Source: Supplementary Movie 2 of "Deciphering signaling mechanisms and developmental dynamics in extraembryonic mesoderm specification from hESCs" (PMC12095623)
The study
The authors treat naive and primed human embryonic stem cells with factors acting on BMP, WNT and Nodal signalling, and follow how the cells change on the way to extraembryonic mesoderm or other fates.

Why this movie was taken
To follow one marker over time in living cells. Primed H9 cells carrying a MESP1-mTomato knock-in reporter were seeded as single cells on Matrigel in CBA medium (CHIR99021, which activates WNT signalling, plus BMP4 and Activin-A). mTomato (red) reports expression of MESP1, a primitive streak marker gene. Left panel: bright field. Right panel: mTomato fluorescence of the same field. Confocal time-lapse, 10× objective, one image every 5 h for about 4 days, so many consecutive video frames repeat the same time point. Medium was refreshed at 24 h, just before imaging. The printed clock runs from 24 h to 119 h; the paper counts time from seeding. Scale bar 100 µm.

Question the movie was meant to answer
Does MESP1-mTomato signal change during CBA treatment, and if so when and in how many cells?

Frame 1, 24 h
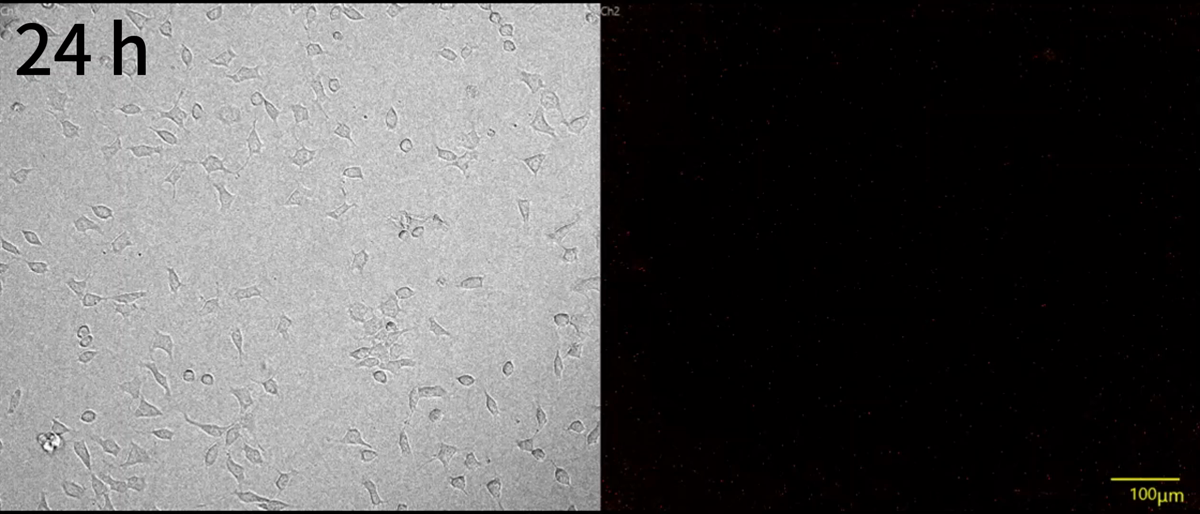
These primed human embryonic stem cells, which normally grow as compact epithelial colonies, have spent 24 h as dispersed single cells under three mesoderm-promoting signals. CHIR99021 inhibits GSK3, so β-catenin accumulates and drives WNT targets; BMP4 acts through SMAD1/5/9, and Activin-A acts through SMAD2/3, as Nodal does. In embryos and other stem-cell cultures, such inputs together induce the T-box factors TBXT and EOMES. These help switch on MESP1, usually in a brief pulse as cells leave the primitive streak as nascent mesoderm. The knock-in makes mTomato report that locus, though the fluorophore must be made and matured first, and it may outlast transcription. The experiment asks whether these cells pass through a MESP1-expressing, streak-like state, when, and how many do so.

For now the reporter is off or below detection: no cell-shaped mTomato signal matches the many cells in bright field, and the scattered faint specks look like detector noise. The cells are sparse and mostly attached to the Matrigel, angular or spindle-shaped with short protrusions, with only a few loose groups. Some are rounded, perhaps dividing or poorly attached. The spread shapes probably reflect low density and few neighbours, so they are not by themselves evidence of an epithelial-to-mesenchymal transition.

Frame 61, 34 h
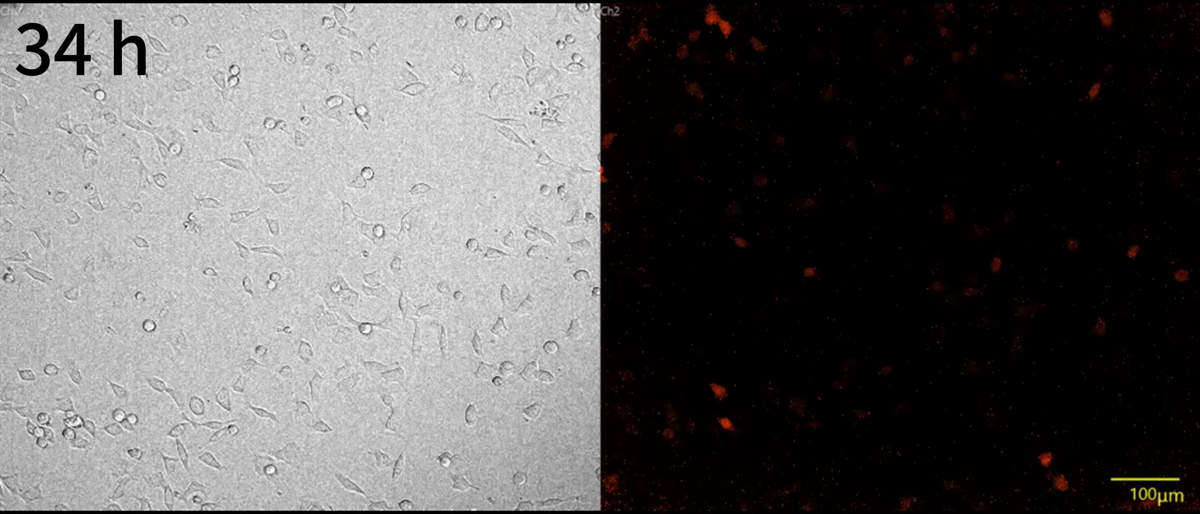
The cells have begun switching on MESP1, and they are doing so asynchronously. A handful carry cell-sized mTomato signal at 29 h; by 34 h there are about a dozen clearly positive cells and many fainter ones, still a minority of the population. Several signals match attached, angular or spindle-shaped cells in bright field, so dying-cell autofluorescence cannot explain them all.

Because mTomato must be made and mature, transcription probably began hours before it became visible. β-catenin and SMAD2/3 probably first had to build up TBXT and EOMES, which would explain a lag of about a day. Isolated cells turn positive, so sustained contact seems unnecessary. The wide range of brightness probably reflects different start times, perhaps set by cell-cycle phase or SMAD activity; the 24 h medium change may also have boosted signalling.

More cells are rounded, some in pairs, consistent with division, though detachment or death is possible. Cells move too far in 5 h to trace individually.

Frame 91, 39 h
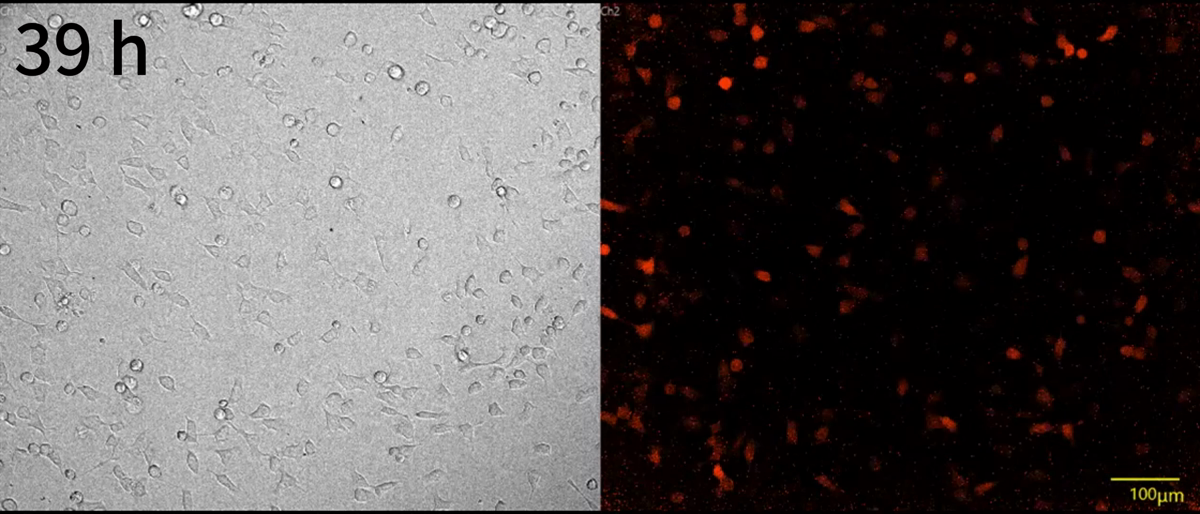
The population is now entering the MESP1-expressing state in large numbers. Clearly mTomato-positive cells have risen from about a dozen to several dozen in 5 h, and many others are faint. Human pluripotent cells typically take most of a day to divide, so division of the early positive cells cannot explain this rise; most must have newly become detectable. Positive cells are scattered across the field, many of them isolated, as expected if each cell responds on its own to uniformly supplied factors rather than to a signal spreading from neighbours.

A plausible cause is that TBXT and EOMES are crossing an activating threshold in many cells within a few hours of each other. The brightest cells also exceed those at 34 h, but stable mTomato can accumulate without faster transcription. Both spread and rounded cells are positive; rounding, perhaps for mitosis, could concentrate the fluorophore and exaggerate brightness. Dark cells may be late or unresponsive.

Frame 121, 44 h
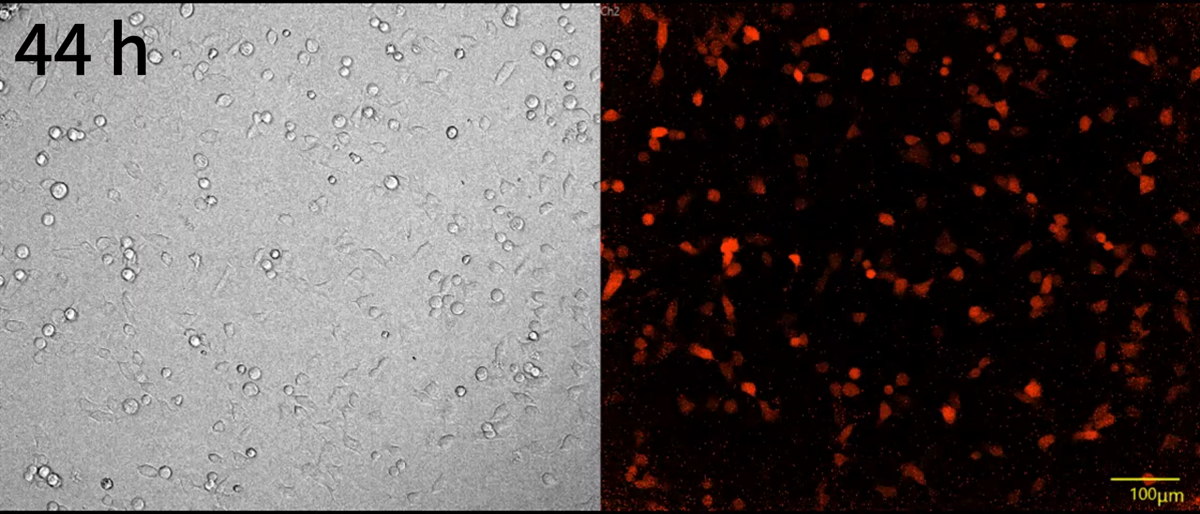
MESP1 expression is still spreading through the population and has not yet peaked. Roughly 140 cells now carry clear mTomato, about twice the number at 39 h, and positive cells now make up around half of the population or a little more. One round of division could at most about double the count, but bright field shows no matching jump in cell number, so new activation is probably the main cause. Many signals are also stronger, meaning mTomato is being made faster than it is lost or diluted. Faint cells beside bright ones suggest that late responders are still joining, although weak expressers would look the same.

More cells have rounded up. Some rounded cells are mTomato-positive and others appear dark, so rounding does not simply mark the MESP1 state. Mitosis, weakened adhesion or stress are all possible. Positive cells also occur in small touching groups, perhaps sisters inheriting the fluorophore or cells that met by migration; 5 h gaps cannot separate these.

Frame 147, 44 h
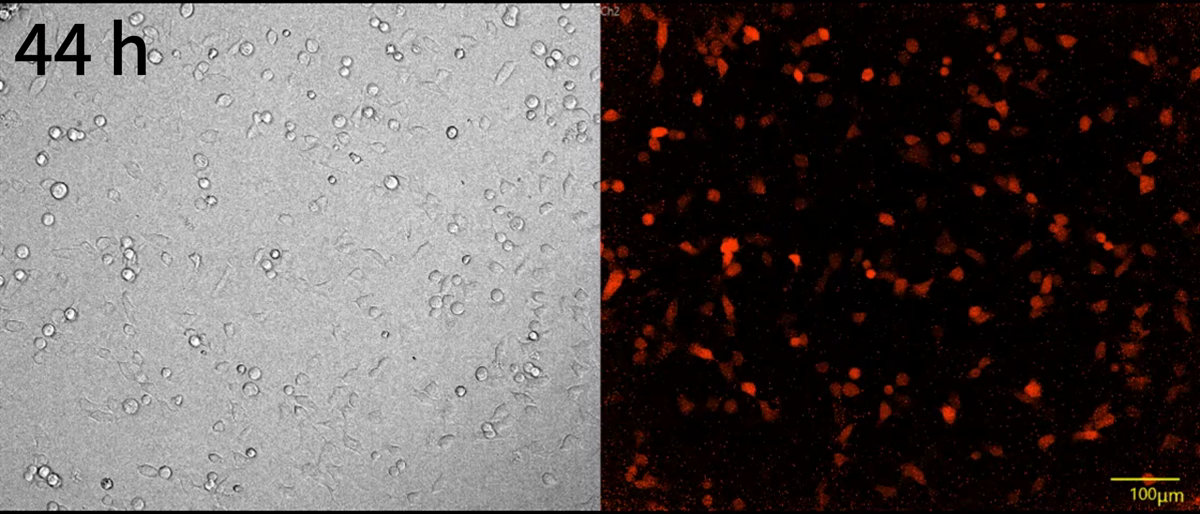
The cells have not moved on from the state described at 44 h, because this frame repeats the same time point: the clock is unchanged, and every cell keeps its position, shape and mTomato level. The stillness therefore says nothing about the biology; it does not mean that MESP1 activation has reached a plateau or that the cells have stopped migrating. Whether the reporter is still rising, levelling off or starting to fall can only be judged from the next image, 5 h later.

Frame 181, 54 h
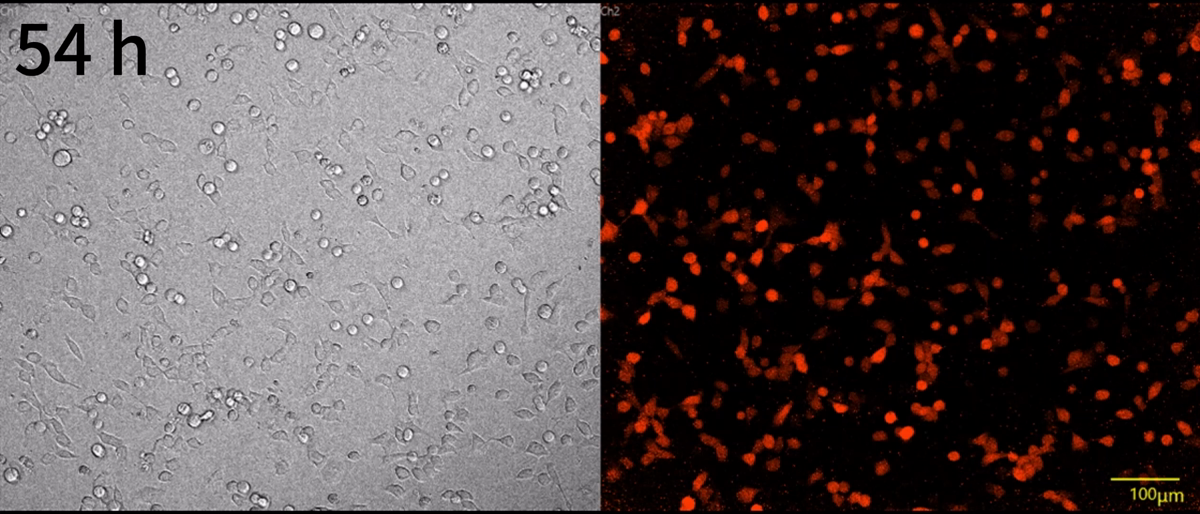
Most cells in the population have now entered the MESP1-expressing state. About 240 carry clear mTomato at 54 h, roughly 1.7 times the number at 44 h, and most cells visible in bright field seem to have a matching signal. Bright field also shows more cells than at 44 h, so division of already positive cells, which hands mTomato to both daughters, probably adds to late activation; migration into the field could too. Signal persists despite this dilution, so synthesis probably continues, although stable fluorophore could hide a transcriptional decline.

The brightest cells are mostly compact and rounded while spread cells are dimmer, so thickness may account for some of the variation. Positive cells increasingly touch, forming chains and small clusters with long protrusions. One spread cluster present at 49 h is no longer recognisable 5 h later, though a group of touching cells still lies within about 20 µm of where another stood. The contacts therefore look loose and mostly changeable rather than those of a stable epithelial sheet. That fits motile nascent mesoderm, but shape and movement alone cannot establish this fate.

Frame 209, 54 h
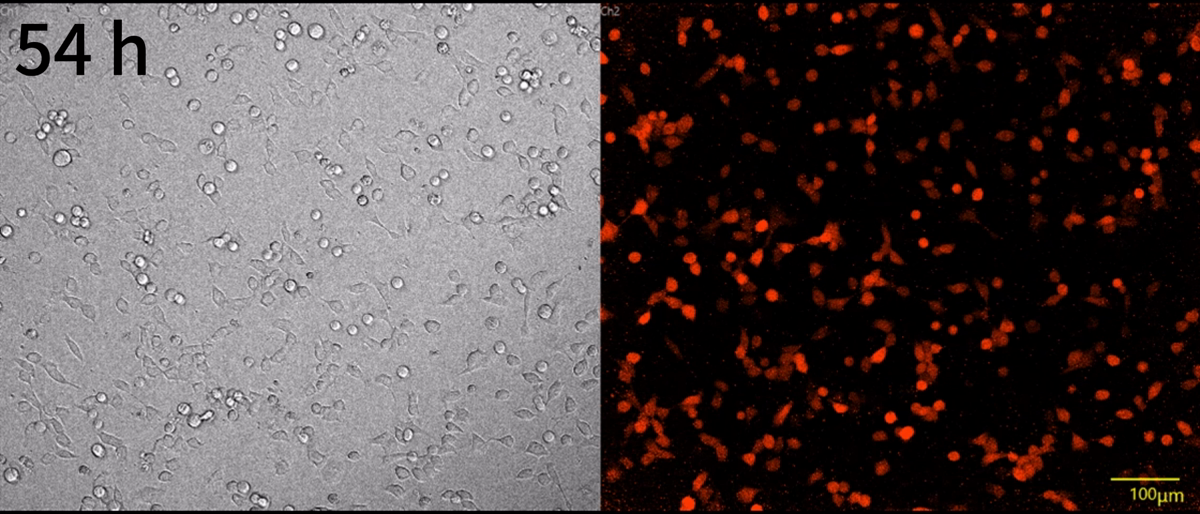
No biological time has passed: the cells are shown at the same 54 h time point, and each keeps its position, outline and mTomato level. The unchanged signal therefore cannot be read as a plateau in MESP1 expression, nor the unchanged positions as a halt in migration. The 59 h image can show whether mTomato in the population is still accumulating or being lost and diluted.

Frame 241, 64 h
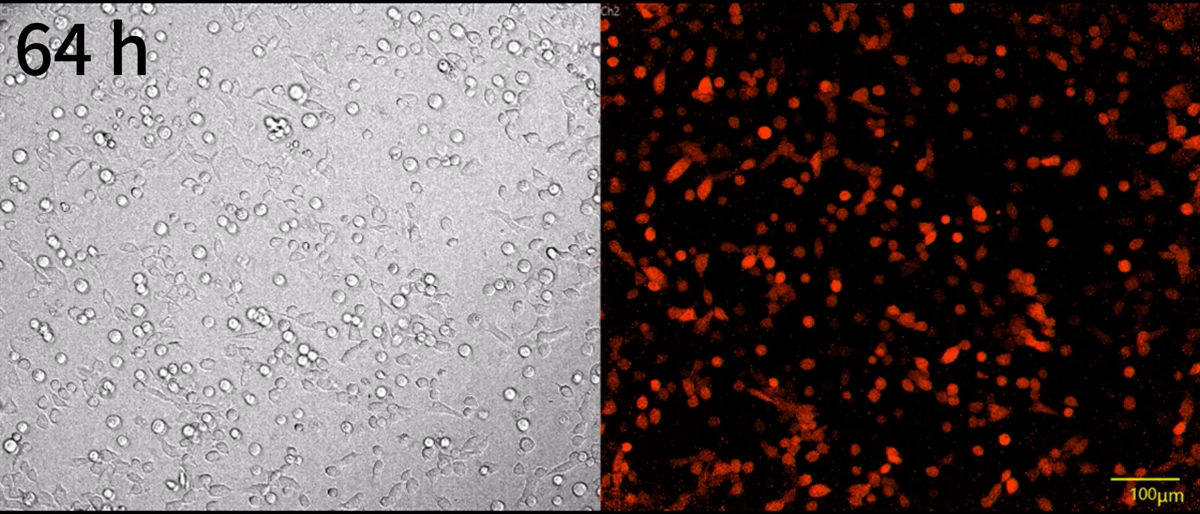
The population's MESP1 response appears to be levelling off: the switch-on phase is largely over, and growth now accounts for much of the change. Positive cells rise only modestly, from about 240 at 54 h to nearly 300, while bright field shows more cells, so division probably supplies many of the additions, with some migration or late activation. The field's total mTomato is still about a fifth higher than at 54 h, but most of that gain came by 59 h. The brightest cells are no brighter than at 54 h, as expected if synthesis now only roughly balances sharing between daughters and decay. MESP1 transcription may already be falling, as its brief embryonic pulse would predict, but lasting fluorophore hides the shut-off time.

The branching chains at 59 h have largely rearranged by 64 h, supporting loose, changing contacts. Many more cells are now round and refractile. Over half of these carry clear mTomato, but it is weaker than in rounded cells at 54 h and than in typical attached or flush positive cells. They may be losing reporter, or may sit above the focal plane. Mitosis lasts only about an hour, so it cannot explain most of them; weak adhesion to Matrigel or stress is likelier.

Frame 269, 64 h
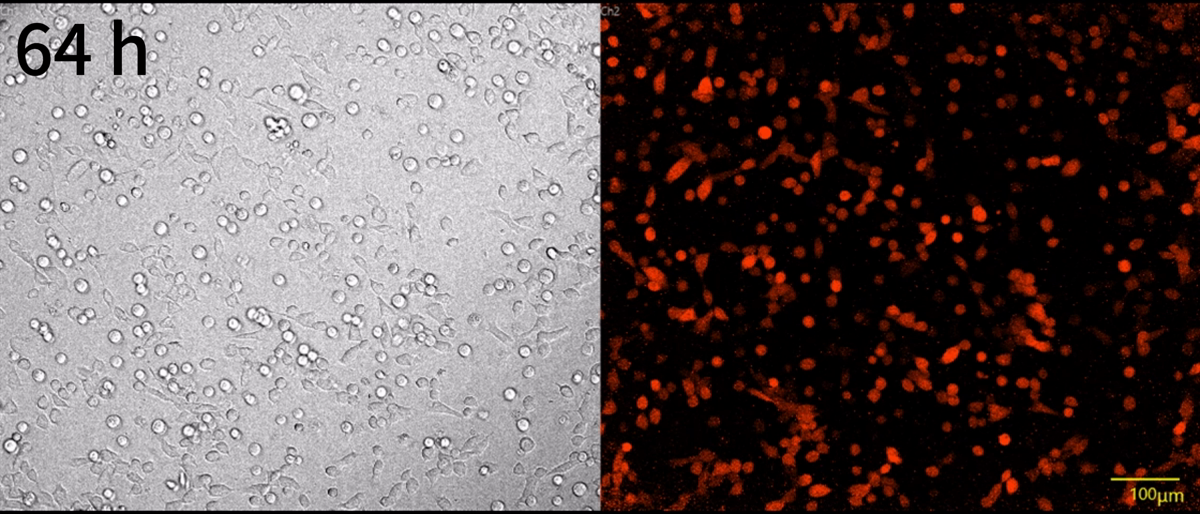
The cells are still at 64 h: the same image is repeated, and every cell keeps its position, outline and mTomato level. This adds no evidence for the suggested levelling off of the MESP1 response, which rests only on comparing 64 h with earlier time points, and it does not mean that the cells have stopped moving or dividing.

The next image, 5 h later, can test that idea. If MESP1 transcription is shutting down, mTomato should start to fade in spread and rounded cells alike as the protein decays and is shared between daughters. If only the focal plane or lifting of the rounded cells lowered their signal, attached cells should keep theirs. Continued synthesis would hold the signal steady even as cell number rises.

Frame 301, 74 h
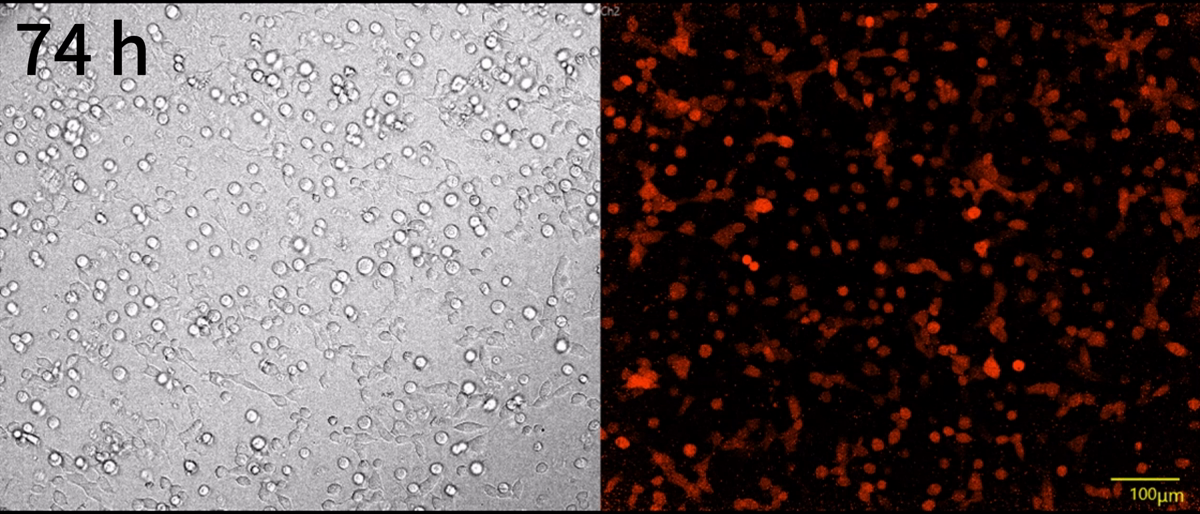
The population is now probably just past its peak of MESP1 reporter, and the loss starts in the brightest and rounded cells. Total mTomato in the field falls only about 12% from 64 to 74 h, but cells as bright as the brighter ones at 64 h drop to about half their number. Rounded cells are typically about a third weaker, first at 69 h and again at 74 h, whereas the typical attached cell holds its level and most positive cells remain detectable. That uneven start fits falling synthesis in the strongest expressers, with stable protein lingering elsewhere. The rounded cells may also be lifting above the focal plane, so their loss need not all be protein turnover. Other work on an H9 MESP1-mTomato line also found the fluorescence peaking at about day 3 and MESP1 protein declining gradually after 72 h [PMC7295063]; ageing medium, last refreshed at 24 h, might also weaken the inductive signals.

Spread positive cells have regrouped into branched, touching clusters that again differ between time points, so contacts stay changeable. Rounded cells became much more numerous by 69 h, and several clumps look granular, perhaps from cell death, but about half of the rounded cells still carry clear mTomato.

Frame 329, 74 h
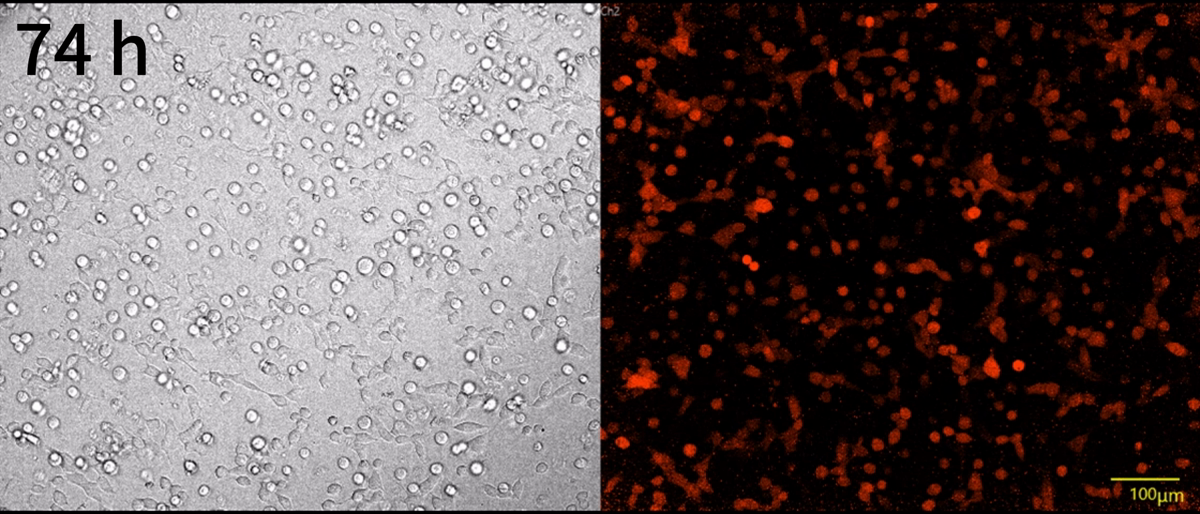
The cells have not advanced beyond 74 h: the same image is repeated, and every cell keeps its position, outline and mTomato level. The steady signal therefore does not mean that the decline in MESP1 reporter has stopped, and the unchanged clusters do not mean that the cells have settled into fixed contacts.

The case for fading still rests on comparing 64, 69 and 74 h, and so far mainly on the brightest and rounded cells. The 79 h image can test it. If MESP1 has been silenced, attached cells should dim too, by roughly half with each division plus whatever protein they degrade. If the loss is mostly dilution in a growing population, dimming should slow wherever cells stop dividing, for example among rounded, poorly attached cells. If rounded cells are only rising out of the focal plane, they should weaken while attached cells hold their level.

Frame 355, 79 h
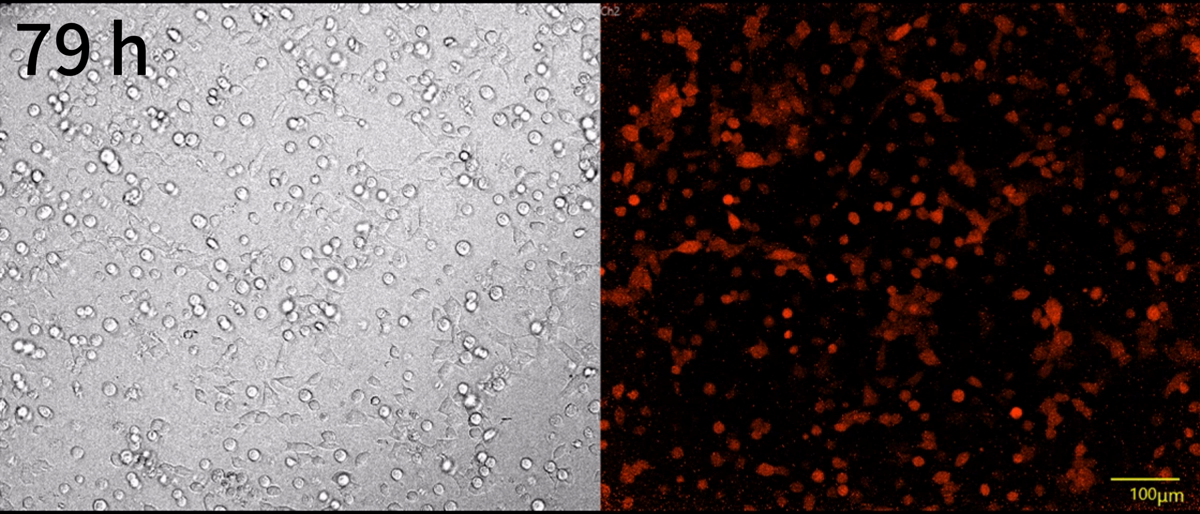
The population keeps losing MESP1 reporter, which supports the idea that the locus is being shut down. mTomato is dimmer at 79 h in rounded cells and now also in the typical attached cell, which has lost about a fifth since 74 h, and bright cells are thinning out. Because rounded cells, which probably divide little, also dim, dilution alone is a weaker explanation. However, individual cells cannot be followed across 5 h, and bleaching or focus drift could still contribute. Most cells remain detectable, as expected from a slow loss of stable protein. Cell number no longer rises clearly, so growth may be slowing or offset by loss.

Spread cells have rearranged again: elongated positive cells now form a chain about 300 µm long, and others partly ring cell-free gaps. This suggests continued motility with temporary contacts, as in mesenchymal cells, but does not identify their fate. A few bright bodies smaller than intact cells are probably shrinking, dying cells or fragments that concentrate mTomato, not renewed MESP1 expression.

